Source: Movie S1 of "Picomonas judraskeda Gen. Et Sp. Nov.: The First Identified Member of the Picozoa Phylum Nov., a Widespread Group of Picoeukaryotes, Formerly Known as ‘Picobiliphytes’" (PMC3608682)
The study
The authors collected surface seawater off Helgoland (North Sea), filtered it through 10 µm and 2 µm membranes, sorted single cells by flow cytometry after staining mitochondria, and grew a culture from one cell. They then studied the organism by light and electron microscopy and by ribosomal DNA sequences. Bacteria are also present in the culture.

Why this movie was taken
It is part of the basic light-microscope description of the living organism, which had not been seen alive before. It films live, untreated Picomonas, a flagellate only a few micrometres in size. No fluorescent marker is mentioned for the movie, so colours probably report nothing. The optics are not stated for it; the paper viewed live cultures by phase contrast, in tissue culture flasks, and this is probably the same. Single panel with a dark border; a printed title appears at the start. No clock or scale bar is visible in the frames supplied, and frame interval and magnification are not given. Many frames are repeats. Whether it is one continuous shot or one cell throughout is unsure.

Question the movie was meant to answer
How, if at all, does a living cell move over time?

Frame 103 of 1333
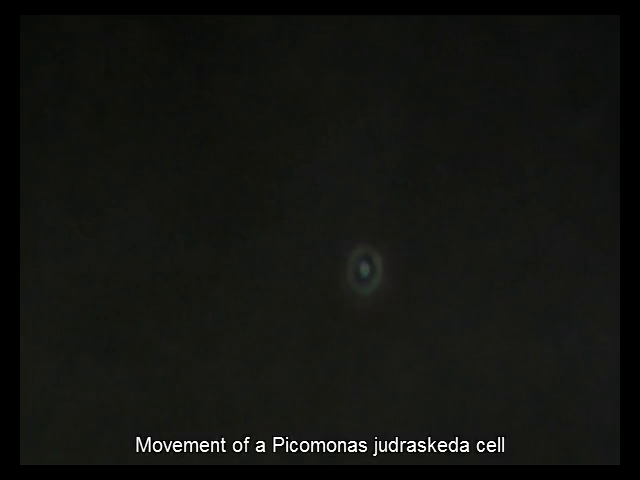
The subject is one living Picomonas judraskeda, a heterotrophic marine flagellate only a few micrometres long. From the electron microscopy of this species, the cell has two halves: an anterior part with the nucleus, a single mitochondrion and the Golgi, and a posterior part with the feeding machinery, the two separated by a large vacuolar cisterna. It has no plastid. Two unequal flagella arise from the anterior part, and their dynein-driven bending is the likely motor for any swimming. Food appears to be particles far smaller than bacteria, taken up at the posterior part, so movement probably also brings the cell into fresh water to feed. At this size viscosity dominates: a cell stops almost as soon as its flagella stop pushing, so pauses and bursts would directly report changes in beating. The movie asks whether the cell swims steadily, rests or switches between modes.

Here a solitary, slightly elongated cell lies in open medium, with no neighbour or resolvable bacterium touching it. Its bright centre and concentric rings are probably phase and focus effects, so I would not call the centre a nucleus. Neither flagella nor the two halves can be made out, so this single frame cannot show which end leads, or whether the cell is resting or swimming.

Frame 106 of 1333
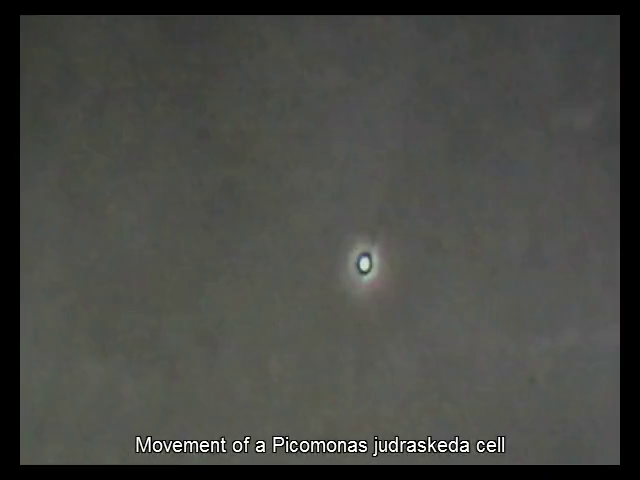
The cell is holding its place: over these three frames it stays almost on the spot, with its long axis pointing the same way, so there is no sign of net swimming. Since viscosity would stop it almost at once without thrust, its flagella are probably idle or beating without net push, or the cell is lightly held to the flask surface. Three frames are too few to call this a sustained rest. The species name refers to a jump, drag, skedaddle cycle described by the authors, and a stationary phase would fit that pattern, but none of those movements has appeared yet.

The body now shows as a compact oval with a dark rim and a surrounding halo, as the picture brightens and probably sharpens, so its smaller look is not contraction. A very faint streak beside one end could be a flagellum, but one frame cannot confirm that or identify the anterior half.

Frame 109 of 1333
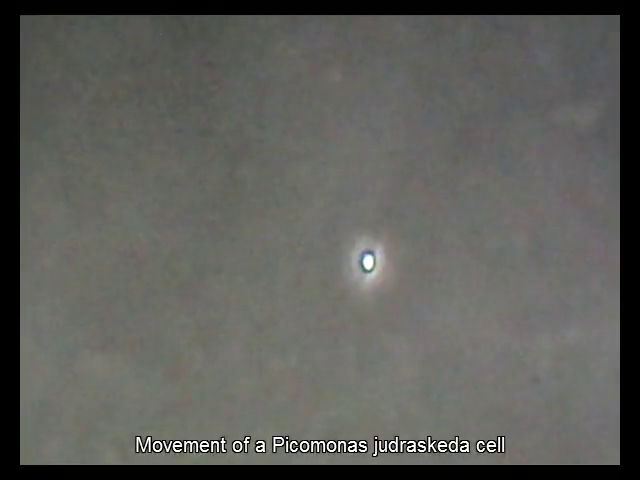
The cell is still resting: it shows no swimming of its own and keeps its compact oval outline and axis. Its slight sideways shift is matched by a faint speck elsewhere in the field, so the view probably moved rather than the cell, and any remaining displacement is too small to count as a swimming stroke. This extends the pause only slightly, but it fits flagella that are idle or beating without net thrust, or a cell lightly held to the flask surface; the frames cannot separate these.

The faint streak beside one end is no longer distinguishable, which weakens the suggestion that it was a flagellum. A thin flagellum could also beat out of focus or blur away, so its absence does not prove that beating has stopped. The brighter cell centre accompanies a brightening of the whole field, and so says nothing about a change inside the cell.

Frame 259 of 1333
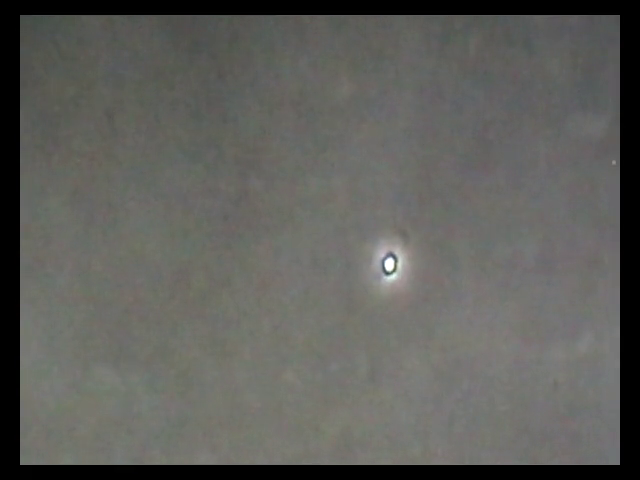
The cell is still resting, now over a much longer stretch. It seems to wander across the field, but a dark speck, probably on the flask surface, shifts with it, and the cell ends almost exactly where it began relative to that speck. Any wobble in between is under a body length and reverses, so it gives no evidence of a swimming burst, though a very brief out-and-back movement could be missed. A freely suspended cell this small should also jiggle and turn by Brownian motion, yet its long axis hardly changes, which favours light contact with the surface over free floating.

A faint, dark streak lies just off one end in the last few views, once the cell is sharply focused. This revives the suggestion of a flagellum that the last note weakened, though attached debris remains possible and no beating is resolved. The brief ringed, enlarged look is most simply defocus, not swelling.

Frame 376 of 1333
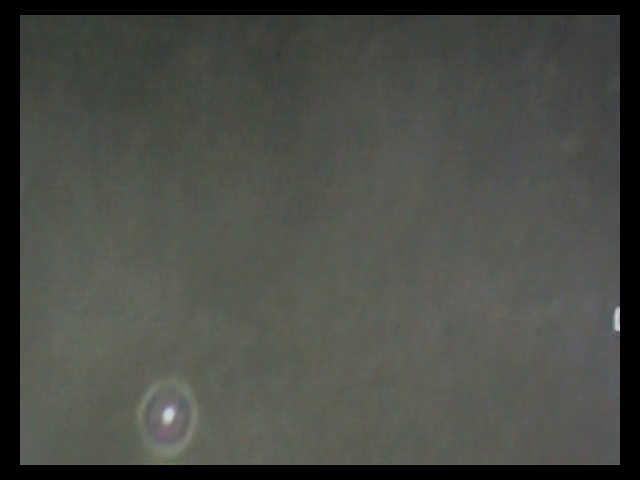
The cell breaks its long rest with a short jump, a slower drag back, a pause and then a flight. The view zooms out by about a quarter between frames 277 and 298, so the cell's shift against marks near the edge before frame 292 is not swimming. At frame 295 the cell shows in two places little more than a body length apart, with nothing between them. By 298 only the new place is occupied, toward the end that carried the faint streak, so the jump is too quick for the video to follow. After a few frames it tilts and moves obliquely back, about five body lengths at an even pace, until about frame 325. It then stays put to 349, and by 358 it lies some sixteen body lengths away, with a motion-blurred streak along its path. Such starts and stops fit flagella switching thrust on and off, since viscosity would end any coasting. The order matches the species name, but no flagellar beat is resolved.

The streak and the change of direction make a stage shift or edit unlikely. The large ringed outline afterward is defocus, so the cell probably also changed depth. The specks move with the partly visible scale bar, so they belong to the imaging path, not the flask as I suggested, and surface contact is less certain.

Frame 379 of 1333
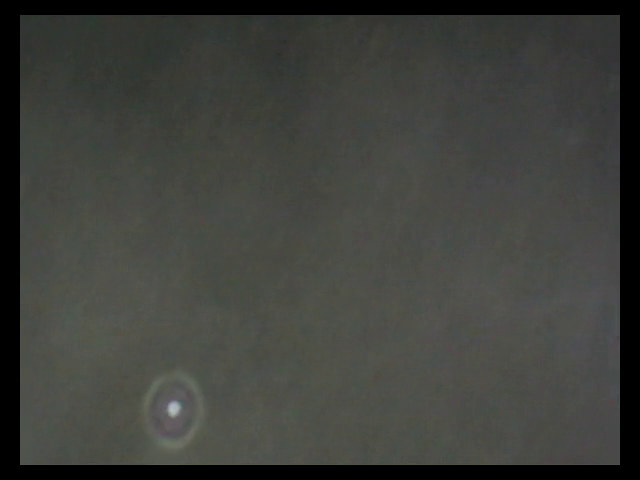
The cell is resting again after its burst, with no swimming detectable over these three frames. Its small oblique shift, well under a body length, comes as the scale bar slips out of view sideways, so at least the sideways part is probably movement of the recorded image. No fixed mark remains to test the rest of the shift. The long axis keeps its direction, which gives no sign of the turning that strong or lopsided flagellar beating would produce. Flagella that are idle or giving no net thrust would explain this, but the interval is too short to tell a settled rest from a brief pause between bursts.

The ringed outline stays the same size, so the cell has probably kept the depth it reached after the burst. Its bright centre turns from slanted to rounder as the field dims. A slight roll or tilt could do this, but so could focus or exposure, so I would not read it as an internal change. No flagellum is resolved.

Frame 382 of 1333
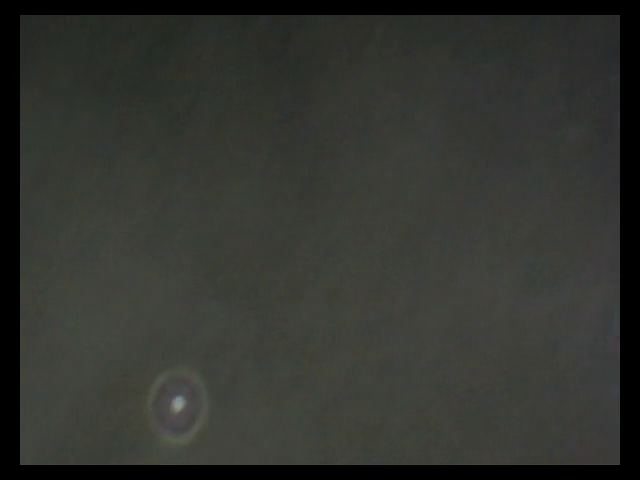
The cell is still resting after its burst. It moves obliquely by only about a tenth of its ringed length and keeps its long axis nearly unchanged, so this is not another burst. With no fixed mark in view, the shift could be image movement, slow drift with the water, Brownian jiggling or very weak flagellar thrust. The pause therefore still fits flagella that are idle or giving no net push, and it is too short and featureless to assign to a phase of the jump, drag, skedaddle cycle.

The bright centre is slanted again as the field dims further, which weakens my suggestion that the cell had rolled or tilted; a focus or exposure fluctuation is simpler. The ringed outline is about as large as before, giving no sign that the cell has changed depth. Neither flagellum is resolved, so its front end remains unknown.

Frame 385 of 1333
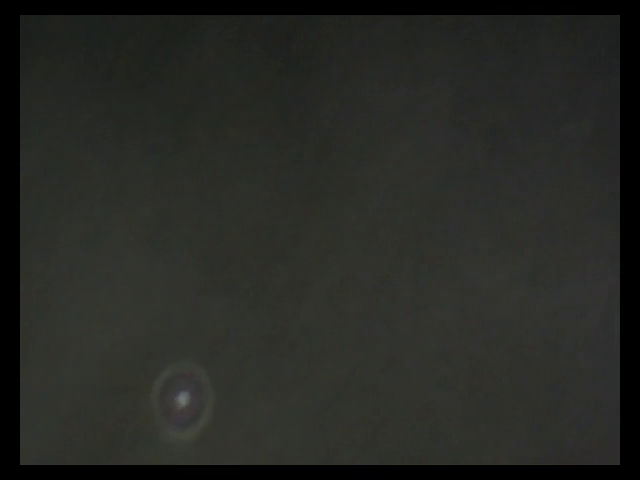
The cell is still resting. It shifts obliquely by only about a tenth of its ringed length and keeps its long axis, so there is no new burst and no turning of the kind lopsided flagellar beating would cause. Successive small shifts could be slow drift, faint thrust or movement of the image. With no fixed mark in view they cannot be separated, and I would not call them the slow "drag" phase. Flagella that are idle or giving no net push remain the simplest explanation.

The ringed outline keeps its size, so the cell shows no sign of leaving its depth. Cell and background have now dimmed together over several views, which looks more like a fade at the end of a shot than the exposure fluctuation I suggested. If so, the length of this pause will go unmeasured, and the next cell shown need not be this one.

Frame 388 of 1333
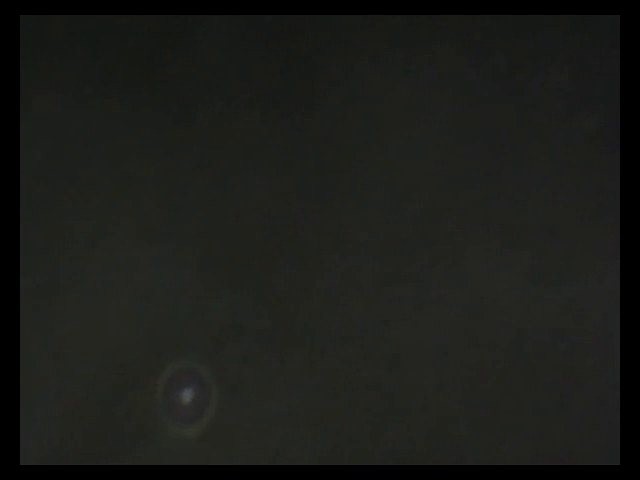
The cell is still essentially at rest, creeping obliquely by about a tenth of its ringed length with its long axis unchanged. The creep is gradual rather than a single jerk, so it gives no sign of a flagellar burst. It is also similar in size and direction to the shifts over the last few intervals. Faint shading in the background creeps the same way, so most of this is probably movement of the recorded image rather than drift with the water or weak, sustained thrust. A small contribution from the cell cannot be excluded in so dim a field, but I would not call this "drag".

The ringed outline keeps its size, so the cell has probably stayed at the same depth. Cell and background have darkened together again, which strengthens the reading of a fade-out and means the dimming reports nothing about the cell. This shot therefore probably ends with the cell paused after its burst, leaving the trigger for the next one unseen.

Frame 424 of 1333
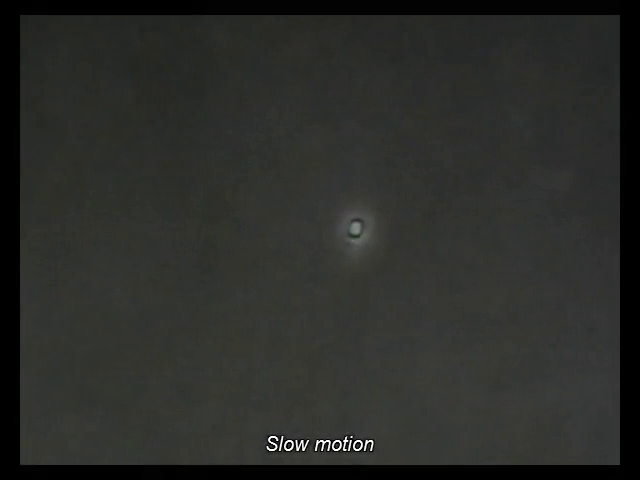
The movie has cut to a new sequence, so the cell's different place and depth here are not evidence of swimming. The cut confirms the fade-out suggested earlier, and the length of the pause after the burst stays unmeasured. This cell, either the same one replayed or another, is a compact oval with a dark rim and halo, much like the resting cell before its burst. The ringed outline is gone because this cell lies close to focus, not because it has shrunk.

The printed caption says slow motion, so from here apparent speeds underestimate real ones and cannot be compared directly with the first shot. The slowing was probably chosen because flagellar thrust starts and stops too quickly to follow at normal speed. A tiny dark point and faint haze lie just off one end, where a flagellum could emerge, but debris or halo would look similar. One view cannot show whether the cell is resting or moving.

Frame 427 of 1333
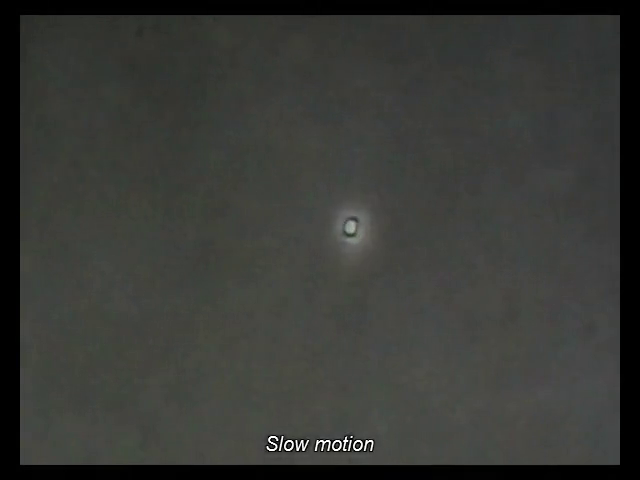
The cell is essentially resting as the slow-motion sequence opens. It shifts about a quarter to a third of its length, mostly sideways to its long axis, and barely turns. A faint smudge in the background hardly moves, so this is probably not just movement of the recorded image. The smudge may lie in the optics, however, so stage movement or drift of the water is still possible. A small sideways step without rotation is weak evidence for flagellar thrust. Brownian jiggling or slow drift would explain it equally well, and idle flagella, or beating with little net push, still fit.

The dark point beyond one end is no longer distinct, although the haze there remains, which weakens the suggestion that it marked an emerging flagellum. The cell keeps its compact outline, so it shows no clear change of depth. It brightens together with the whole field, probably as the shot fades in, so this reports nothing about its physiology.

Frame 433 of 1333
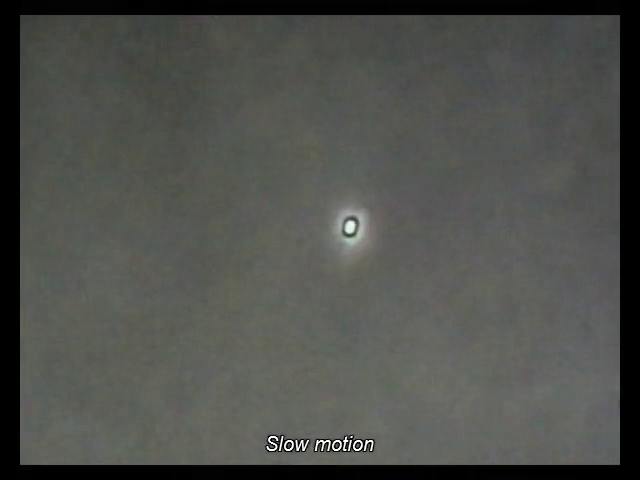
The cell stays at rest, with no measurable shift or turn. The small sideways step in the last note has not continued, so steady drift with the water or sustained weak thrust now looks less likely as its cause; a brief jiggle or image movement would fit better. Because the sequence is slowed, this interval covers even less real time than its frame count suggests, so it says little about how long the cell can rest. Idle flagella, beating without net thrust, or light contact with the surface all remain possible.

The compact outline and dark rim are unchanged, giving no sign of a depth change, and the brighter centre follows the fade-in of the whole field. The haze beyond one end persists as a faint, slightly oblique wisp. A flagellum, still or blurred by beating, could produce it, but so could uneven phase halo; without a distinct filament or a visible beat, it cannot identify the anterior half.

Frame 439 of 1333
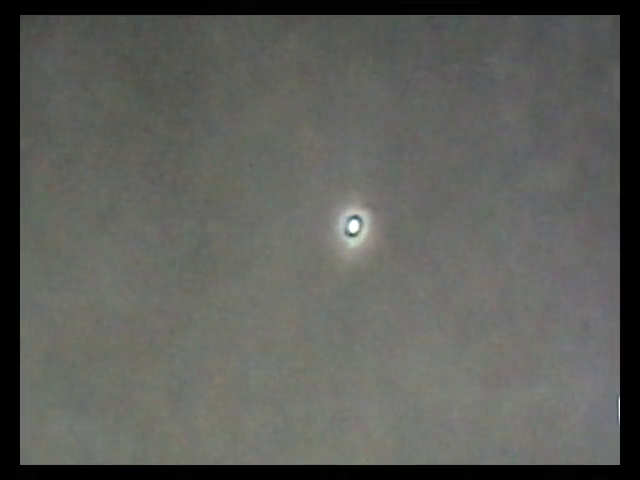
The cell is still resting. It edges sideways by only about a sixth of its length and tilts slightly at most, far short of a flagellar burst. A bright-edged mark at the border of the view, perhaps the end of the scale bar seen earlier, emerges without moving the same way, so image movement alone does not readily explain the step. Brownian jiggling, slight water drift or very weak thrust would each be enough, and a loosely held cell could also rock this much. Flagella that are idle or giving little net push therefore remain the best fit, though slow motion makes this a very short stretch of real time.

The rim looks thinner and the centre brighter as the fade-in continues, with the outline nearly the same size, so neither swelling nor a depth change is indicated. The wisp beyond one end has blended into a broader haze, which weakens the case for a flagellum there and leaves the front end unidentified.

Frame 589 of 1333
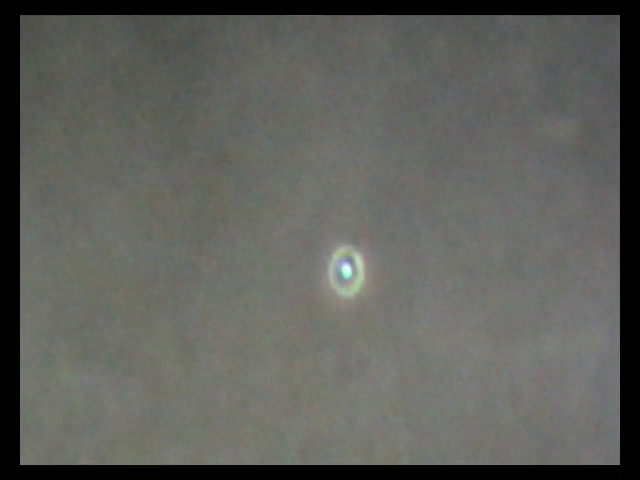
The cell leaves its rest with a quick jump, followed by a slower drag back, and then stops. At frames 472 to 475 it shows in two overlapping places about one body length apart, mostly along its long axis. By 478 only the new place is occupied, so even in slow motion the jump is over in about one step of the original video. It waits there for some twenty frames, then from about 499 moves almost straight back, passes its starting point and stops by about 553. Judged against the background smudge and shading, which shift with the recorded image, the return covers about five body lengths at a fairly even pace. The small apparent return by frame 589 matches the smudge and is not swimming. A sudden step, a pause and then a steady reversed run fit flagella changing their thrust better than Brownian jiggling or a steady water flow. The pattern resembles the jump and drag of the species name, with no flight after it in this interval.

The body tips slightly as the drag begins and then straightens, so any thrust was mostly balanced. From about 511 to 532 fine lines extend past the trailing end, possibly flagella, but motion blur, frame blending or uneven halo could give the same look. The ringed outline is already present by 445, before the jump, so it reflects focus rather than swelling or a depth change caused by the move.

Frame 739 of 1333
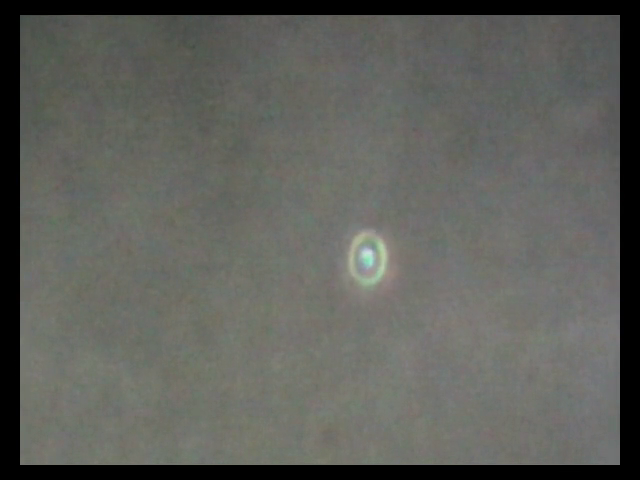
The cell is resting again after its jump and drag. It wanders within the view, but the background smudge follows the same path, so the gap between them changes by much less than a body length. The drift is therefore movement of the recorded image, with no sign of swimming. Because viscosity stops a cell this small almost at once, staying put means the flagella are idle or giving no net thrust, or the cell is lightly held to the surface. Its long axis stays fixed, which suits surface contact, but in slowed time Brownian turning might simply have had too little time to show.

By frame 664 the cell is again a compact, dark-rimmed oval, and by frame 714 it is ringed once more. The smudge sharpens and a dark speck appears during the same spell, so the microscope was probably refocused. From about frame 650 the focus changes and image wander match the start of the first shot step for step, at two-fifths of its speed. This is therefore the same cell and the same rest replayed, and the jump and drag just seen came before the first shot began. Even in sharp focus, no flagellum is clearly resolved.

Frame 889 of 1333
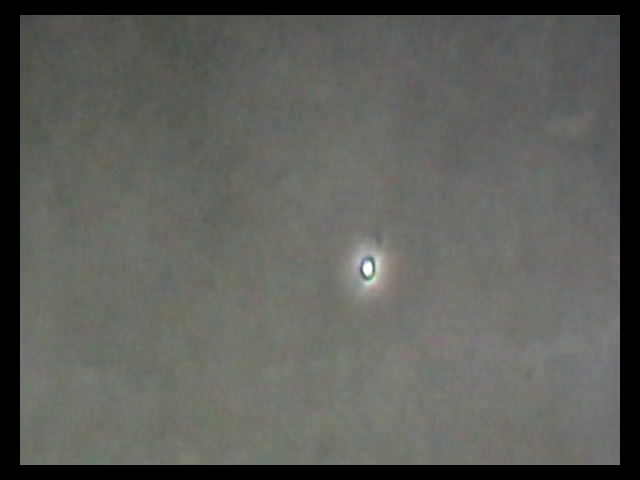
The cell stays at rest throughout this slowed stretch. It shifts sideways and back and then along its axis, but the background smudge takes nearly the same path, so the distance between them changes by well under a body length, with no directed trend. The long axis also holds its direction. Flagella that are idle or giving no net push, or light surface contact, still fit.

The cell turns compact and dark-rimmed by frame 764, blurs to a bright centre with a broad halo, then sharpens again by frame 889. A dark speck shows when the cell is sharp and is lost in between, which points to refocusing rather than the cell changing depth. It also suggests the speck lies near the cell's depth, perhaps on the flask surface.

A faint dark streak lies off the same end, in nearly the same position, both times the cell is sharp. This strengthens the case for a flagellum held fairly still, and qualifies my last remark that none was resolved. Attached debris remains possible, and no beat is visible.

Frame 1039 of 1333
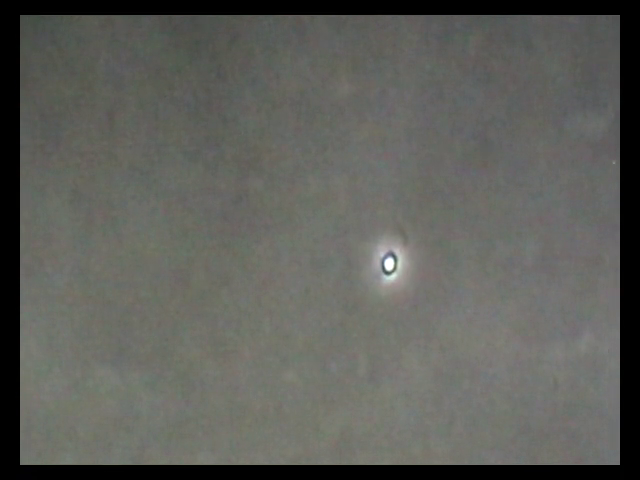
The cell stays at rest, now for another slowed stretch in steady focus. It wanders sideways and back and forth along its axis, but the background smudge follows nearly the same path, so this is again movement of the recorded image. Against the dark speck, the gap changes by perhaps half a body length, too little and too uncertain to count as swimming. The long axis tilts slightly at most. A cell that keeps its place without turning still suggests flagella giving no net thrust, or light hold by the surface.

The dark streak stays off the same end in nearly every view, and it changes from a short mark to a thin, curved line by frame 1039. A flexible filament would do this more readily than rigid debris, so a flagellum is now the better reading. If so, that end is probably the anterior half, where the flagella arise. The curve could reflect slow bending, passive flexing or uneven visibility in the halo. No propagating beat is resolved, and a second flagellum cannot be distinguished.

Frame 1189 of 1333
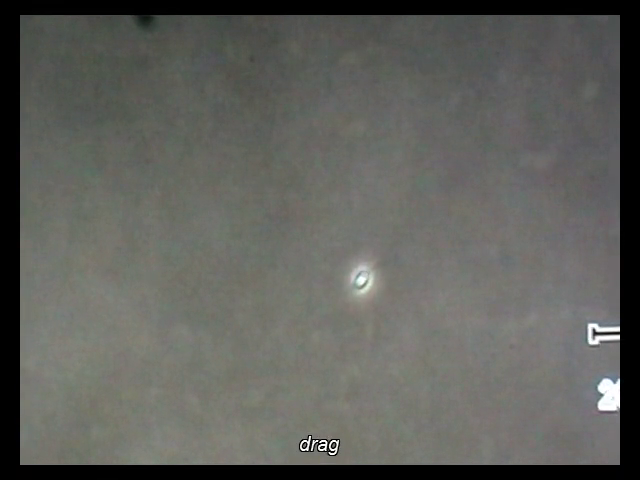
The cell breaks its rest and begins the movement cycle, which the authors now caption "jump" and then "drag". The view zooms out by about a quarter from about frame 1075 to 1135, so the smaller look and the shift against the scale bar before frame 1126 are not contraction or swimming. At 1129 and 1132 the cell shows in two places little more than a body length apart, the old one fading as the new one strengthens, so the jump takes no more than about one step of the original video. It goes obliquely forward, nearer the long axis than sideways, toward the end with the probable flagellum. The cell then waits until about 1150 before it reverses and covers three to four body lengths at a fairly even pace through frame 1189. Without thrust viscosity would stop it, so the steady return points to sustained flagellar work, perhaps a change in beat or in which flagellum dominates.

The body tilts as the drag begins, lining up roughly with its path. A faint line remains off the end that carried the probable flagellum, so that end leads in the jump and trails in the drag. If it is anterior, the cell is being dragged backward, but no beat is resolved.

The jump, short wait and reversed drag closely repeat those seen near the start of this sequence, so this is a second round by the same cell, not a single accident.

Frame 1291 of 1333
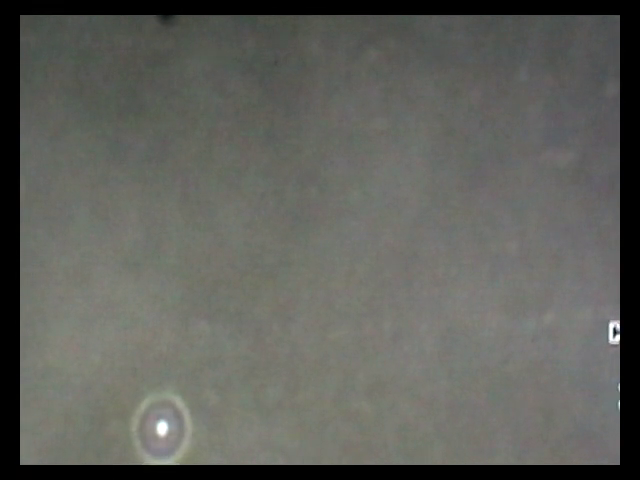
The cell finishes its drag, pauses, then bolts in the "skedaddle". Measured against the scale bar, it adds about a body length by frame 1206, its axis swinging back, which makes the whole drag close to five body lengths. It then holds its place through frame 1267, already captioned but not moving. Its flagella therefore probably stop giving net thrust before a much stronger beat begins. At frame 1274 a curved streak runs about seven body lengths from its resting place, so even in slow motion the flight blurs within one exposure or blended frame; the streak is the cell's path, not a flagellum. By about 1285 it has arrived some sixteen body lengths away, at very roughly ten times the pace of the drag. It is ringed by defocus there, probably because it swam to another depth, and it holds this place to 1291.

The cell flees away from the end with the faint line, so that flagellum may trail, though no beat is resolved. Jump, drag, pause and flight match those of the first shot step for step, so this is the same flight slowed down, not a second one. Such a burst could serve escape or reaching fresh water, but no trigger is visible.

